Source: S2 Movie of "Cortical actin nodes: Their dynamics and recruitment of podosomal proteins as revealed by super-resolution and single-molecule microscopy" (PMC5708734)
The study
The authors use super-resolution and single-molecule microscopy to examine actin structures close to the plasma membrane in cultured cells, mainly NRK cells (fibroblastic), including sub-micron actin clusters that they call "actin-pl-clusters" because both phalloidin and Lifeact label them.

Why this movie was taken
It is part of the basic live-cell description, with no drug and no external stimulation. An NRK cell expresses Lifeact-mGFP, which labels actin filaments (shown in grey, brighter where there is more label). The focus is at the ventral membrane, facing the coverslip; 37°C. Single panel, Nikon N-SIM in 3D-SIM mode, one image every 2.3 s (each built from 15 exposures of 0.1 s), for 60 s. The file has 31 frames but only about 26 are distinct, so some are repeats. No clock is printed. Scale bar 5 µm. The paper names stress fibers, a fine actin meshwork, ruffling membrane and small actin clusters in this recording.

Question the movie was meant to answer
How do the small actin clusters behave over about a minute in an untreated living cell, in shape, position and number, and in relation to the surrounding actin?

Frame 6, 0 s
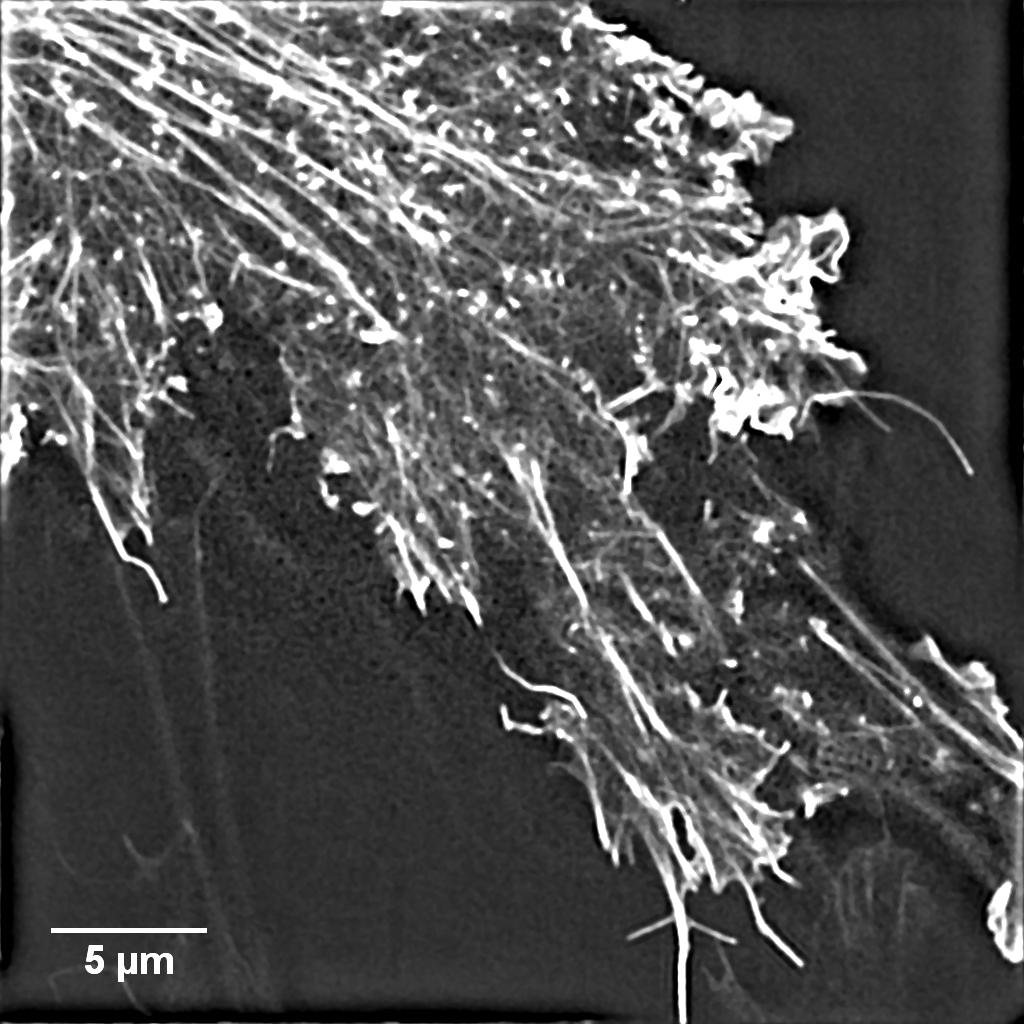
At its ventral surface, this NRK cell maintains several actin networks at once, and Lifeact-mGFP reports the filaments in all of them. Long parallel stress fibers run through the cell body and into the tapering extensions. In fibroblasts such bundles contain myosin II and pull on adhesions to the substrate, so this cell is probably well attached and under tension. Between the bundles, a fine meshwork forms the cortex just inside the plasma membrane. Folded, filament-rich edges mark ruffling membrane, where Arp2/3-driven branching typically pushes the membrane out and up. Thin processes leave the tips of the extensions; they could be filopodia or retraction fibers, which one frame cannot separate.

The actin clusters are the sub-micron dots and short rods, plentiful among the stress fibers and in the meshwork toward the ruffled side, sparser in the extensions. Some lie singly, others in short rows. Brightness alone doesn't show how they form: local nucleation is likely, but some spots could be endocytic actin, adhesion ends or small membrane folds.

With no drug or stimulus, the next minute tests whether clusters persist, move, change shape or turn over, and whether they exchange material with the surrounding actin. This frame gives only their starting distribution.

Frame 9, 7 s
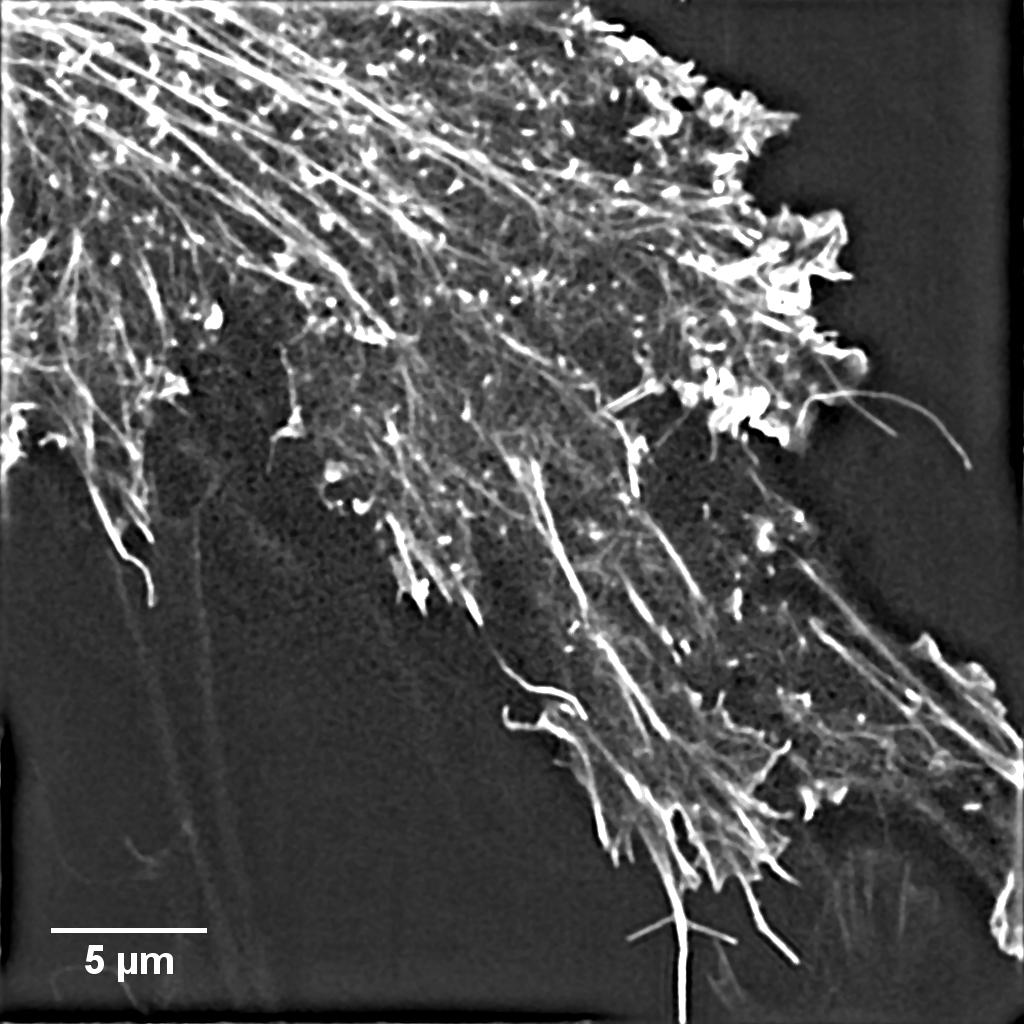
The cell remodels its branched and clustered actin within seconds while its contractile bundles hold nearly still. The main stress fibers keep their courses, as expected of crosslinked bundles under tension. At the ruffling edge, looped folds give way to a more jagged outline, most sharply in the last 2 s, probably through folding of the membrane along with filament assembly and disassembly.

Many actin clusters remain close to where they were, but their shapes change: the short row in the central meshwork becomes an irregular group, and a small rod near the base of the extension shrinks toward a dot. Local assembly and disassembly would explain this, though tilting or movement out of the thin focal layer could too. No clear change in overall number stands out, and exchange with the meshwork cannot be judged.

One process at an extension tip swings sideways by about 0.4 µm, so its end is probably free, which makes a taut, anchored retraction fiber less likely there.

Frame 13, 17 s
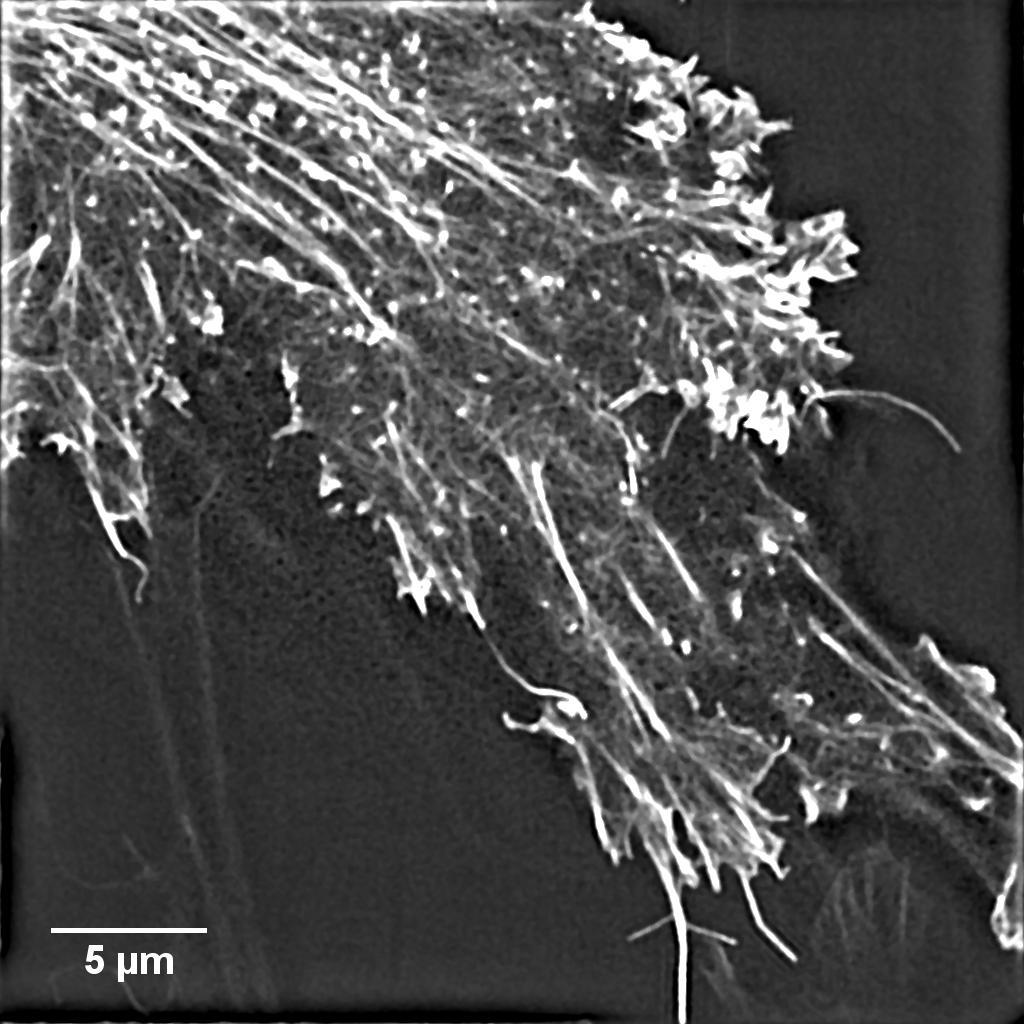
Individual actin clusters now follow different courses under the same conditions, which fits local control of filament assembly better than a cell-wide change. The group in the central meshwork stays in place, but its dots join into a near-continuous streak at 14 s and partly separate again by 17 s. A short column of dots behind the ruffles largely fades, starting by 10 s. A cluster at the base of the far extension, already curved into a crescent at 7 s, keeps that shape until 14 s, then thickens at one end and dims by about a quarter at 14-17 s. Filaments growing from or bridging clusters could explain these changes, as could movement through the thin focal layer. No net change in number is obvious.

The main stress fibers still hold course. One thin bundle in the meshwork grows clearer toward the ruffles from 12 s, perhaps by filament alignment. The rounded ruffle lobe turns jagged and draws back by about 0.7 µm, while a long process beside it swings about 0.6 µm at its tip, consistent with a free filopodium. Its thinner neighbour dwindles to a blurred trace by 17 s, so it has more likely left the focal layer than retracted.

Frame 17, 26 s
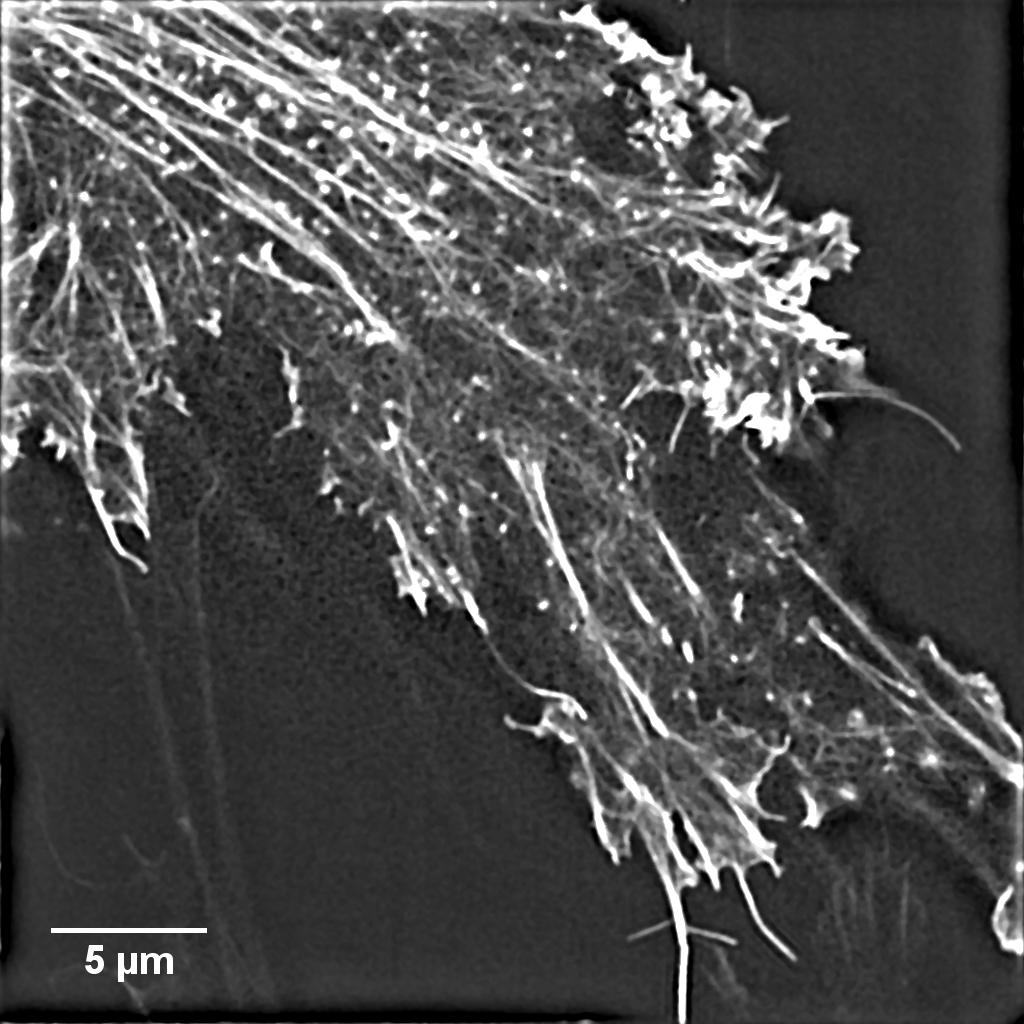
Several actin clusters now lose filaments at their own pace, over about 5-15 s, while neighbours persist, so turnover is unsynchronised. The central meshwork group fades gradually from 17 s; by 26 s it has lost about half of its signal above the meshwork, although two dots still stand out. The crescent-shaped cluster at the base of the far extension condenses into an oblong body by 19 s, dims sharply at 22-24 s, and leaves wispy strands by 26 s. Its filaments may be disassembling or spreading into the meshwork; Lifeact brightness cannot separate these. The bright rod beside the notch below the ruffles also shortens toward two dots. A small focus shift could contribute, although the fibers and many neighbouring dots remain sharp. Among the stress fibers the dots keep about the same number.

The lower ruffle, after drawing back, pushes out again. From 22 s it sends a thin sheet into the angle beside the long process, where a faint thin process has reappeared, and by 26 s the sheet reaches the long process, probably through branched assembly, or by a fold settling into focus. On the opposite side of the cell, a hooked process loses its curled end by 22 s, by retraction or by lifting out of focus.

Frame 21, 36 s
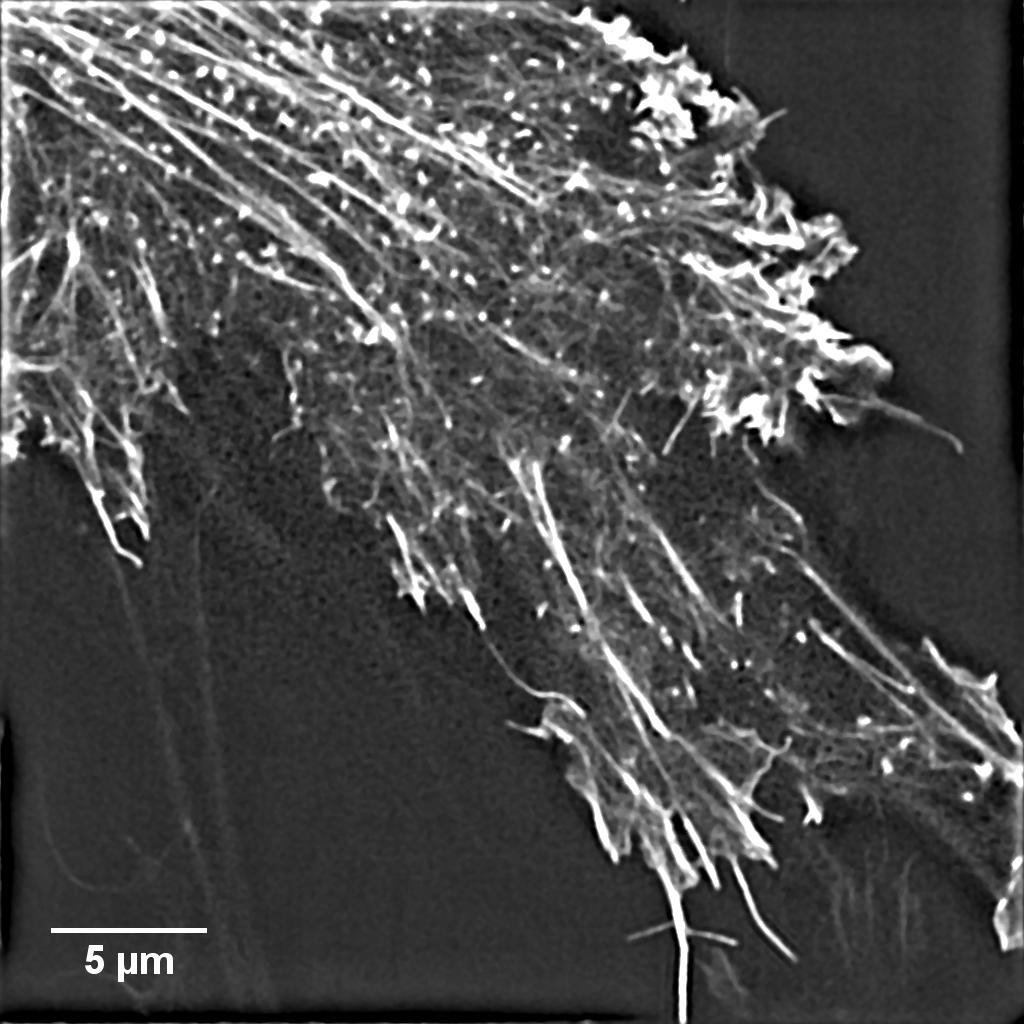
The cell extends the thin actin-rich sheet at the lower ruffle. The sheet, already touching the long process at 26 s, fills the rest of the angle by 29-31 s, and its filament-dense rim moves out, by up to about 0.9 µm in 10 s. This speed is compatible with Arp2/3-driven branched growth, which fibroblast lamellipodia and ruffles require (PMC7882613), although unfolding or settling of a ruffle could contribute. The process tip barely moves while the sheet advances around its base.

Clusters are lost and formed side by side. The remnants of the central group fade almost to the level of the meshwork, and a chain of dots beyond the notch below the ruffles breaks up gradually, leaving wisps. In the central meshwork, a compact dot becomes conspicuous at 31 s, close to where one had shone at 14-19 s, and stays bright at 36 s, so a site can probably be used again. Another spot, among thin bundles, broadens into a triangle by 31 s and persists. The triangle seems to touch those filaments, so it may share or anchor them, but overlap would look the same. A new dot beside a pair of fibers brightens steadily from 29 s. Gains now slightly outweigh losses: counted dots rise by about 10%, among the stress fibers and behind the upper ruffles. The main stress fibers persist.

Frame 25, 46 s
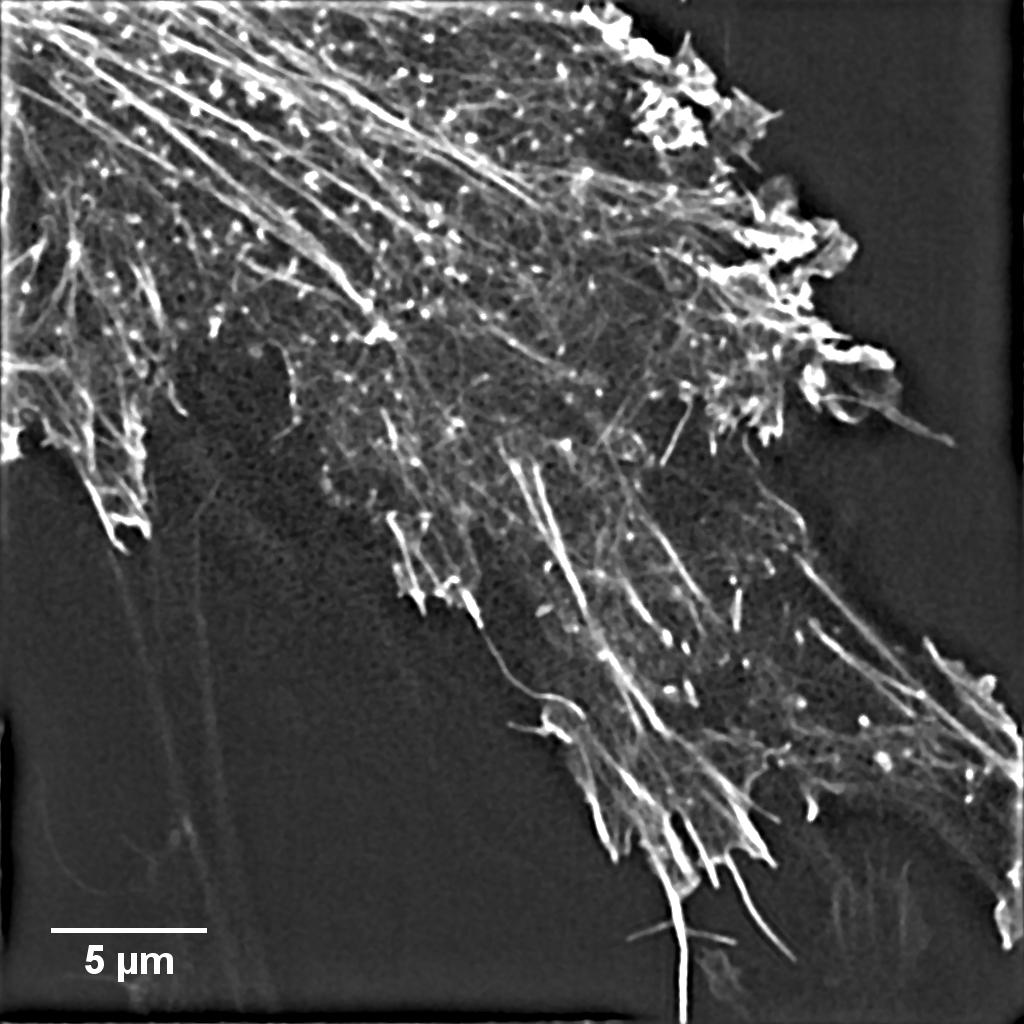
Actin clusters in the central meshwork lose their compact form while thin bundles around them become clearer, the strongest hint so far that the two might share filaments. The triangular cluster is still bright at 41 s, then loosens from 43 s into a fainter patch by 46 s with a separate bright dot beside it, lying on thin bundles that now run more continuously toward the ruffles. Two dots just beside those bundles fade over about 5-7 s. Filaments could be released into the bundles, but simple disassembly next to aligning bundles would look the same.

A second thin bundle crosses the meshwork below the ruffles. It is a fragment at 36 s and a continuous arc about 6 µm long at 38-41 s, but fraying by 43 s and patchy at 46 s, so filaments there probably aligned only briefly. Elsewhere, the bright end of a main stress fiber fuses with the cluster beside it into one compact body by 43 s, as a narrow gap opens in the fiber just behind it. The cell may be severing or disassembling filaments there, or the fiber may arch out of focus. Clusters can thus probably take up older actin as well as disperse.

In the lower ruffle, a dense actin clump thins into finger-like strands, while the sheet beside the long process persists with a curled, actin-rich rim.

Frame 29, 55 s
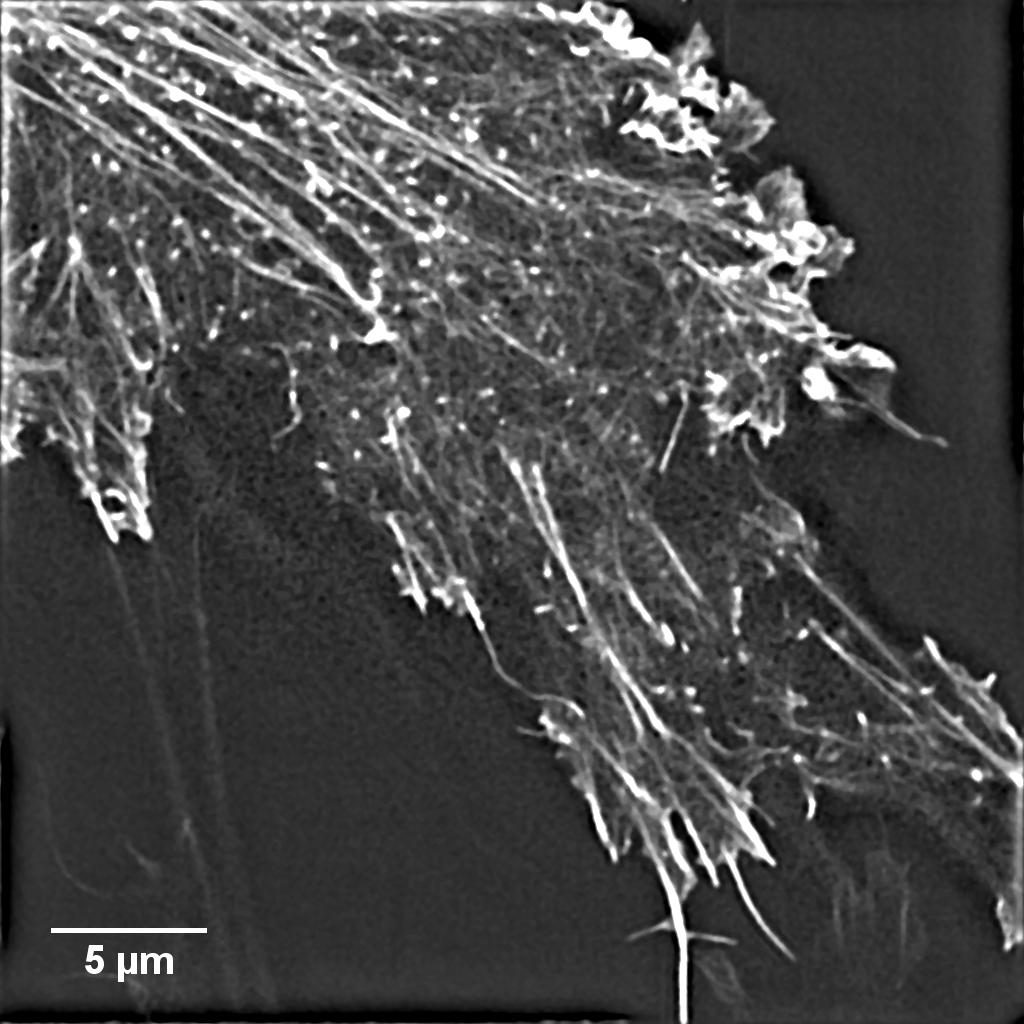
Actin clusters keep turning over, and the cell now also dismantles one of its thin bundles, so its cortical filaments reorganise almost as fast as its dots. The bundle below the ruffles, patchy at 46 s, keeps only its lower part by 50 s and is barely traceable by 55 s. The triangular cluster's patch disperses by 48-50 s, while the bright dot beside it persists on thin strands running to the ruffles, which fits filament sharing but doesn't prove it.

Near the paired fibers, the dot that had brightened since 29 s peaks at 46 s and has largely faded by 53 s, a course of about 25 s; another dot nearby is brightest at 46-50 s and weakens by 55 s. In the far extension, a large dot fades over about 5-9 s while others persist or brighten, so losses remain local. At the main stress fiber's cut-back end, separate dots join into a short curved strand by 55 s, so clusters can link up as well as disperse.

At the opposite edge, an actin dot in the web beside the shortening process lengthens into an arc at 50-55 s. Thin membrane fills in around the curved process at the extension's edge from 50 s, and an upper ruffle lobe enlarges, probably through branched assembly or unfolding. The main stress fibers persist.

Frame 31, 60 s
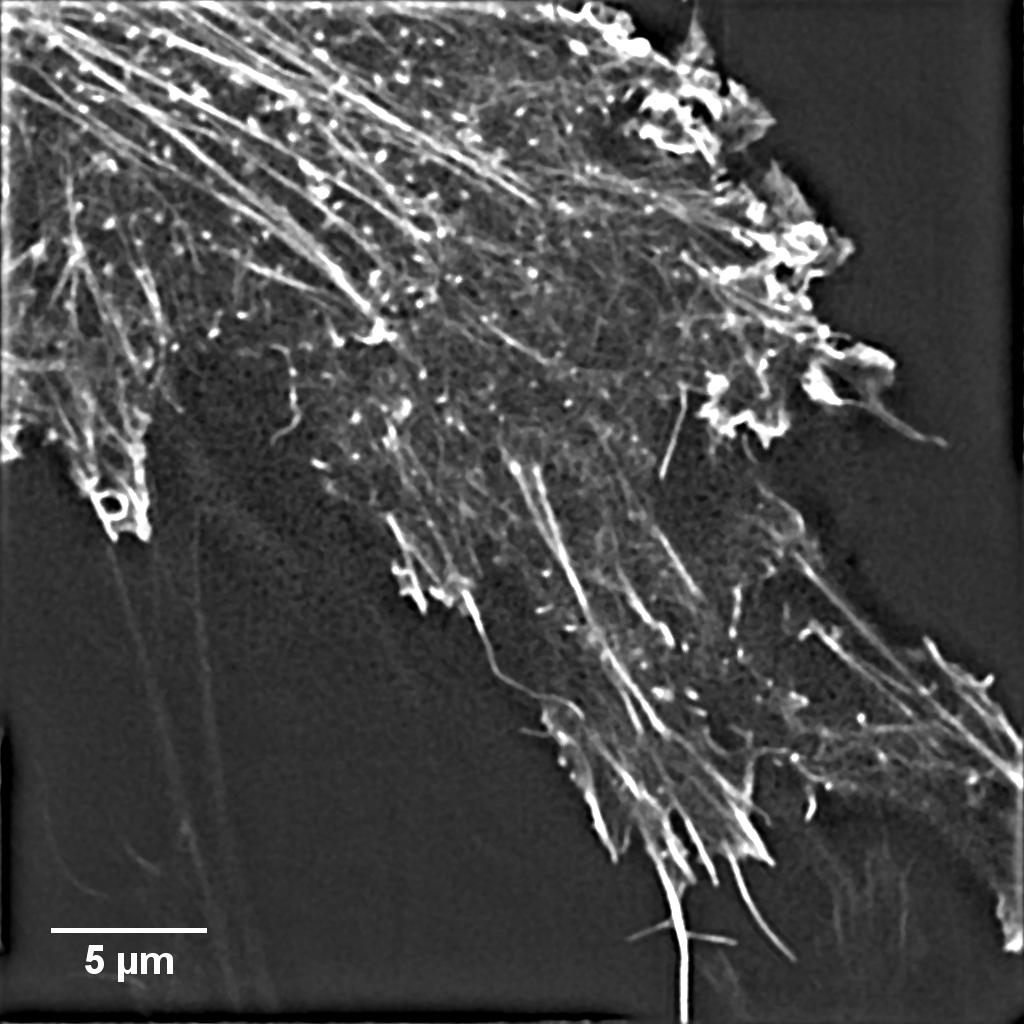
A curved actin strand beside the end of a main stress fiber, which dots had joined to form, loosens from the fiber at 58 s and breaks into separate pieces again by 60 s. Compact clusters can therefore probably arise from longer structures as well as by fresh nucleation, perhaps through severing or local disassembly, though strands arching out of focus would look similar. At the opposite edge, the actin arc beside the shortening process closes into a ring about 1 µm wide by 60 s, with the process's shaft as one side; a small membrane cup or ruffle could do this. In the far extension, a bright dot softens into a faint patch.

The lower ruffle gathers its finger-like strands into a thick, wavy rim, and two upper lobes turn from rounded to pointed, which suggests membrane folding alongside filament turnover. A thin strand now links a curved process to the extension's edge.

Over the minute, clusters mostly stay in place, shifting by about 0.15 µm in 10 s, while changing shape, splitting, merging or vanishing. About half of those bright at the start can be followed for 7-10 s and about a quarter for 20 s. Their number shows no net change once the steady fading of the whole label is allowed for. The main stress fibers last throughout, apart from the gap near one end. Clusters and thin filaments often change together where they touch, which suggests exchange, but Lifeact brightness cannot prove it.

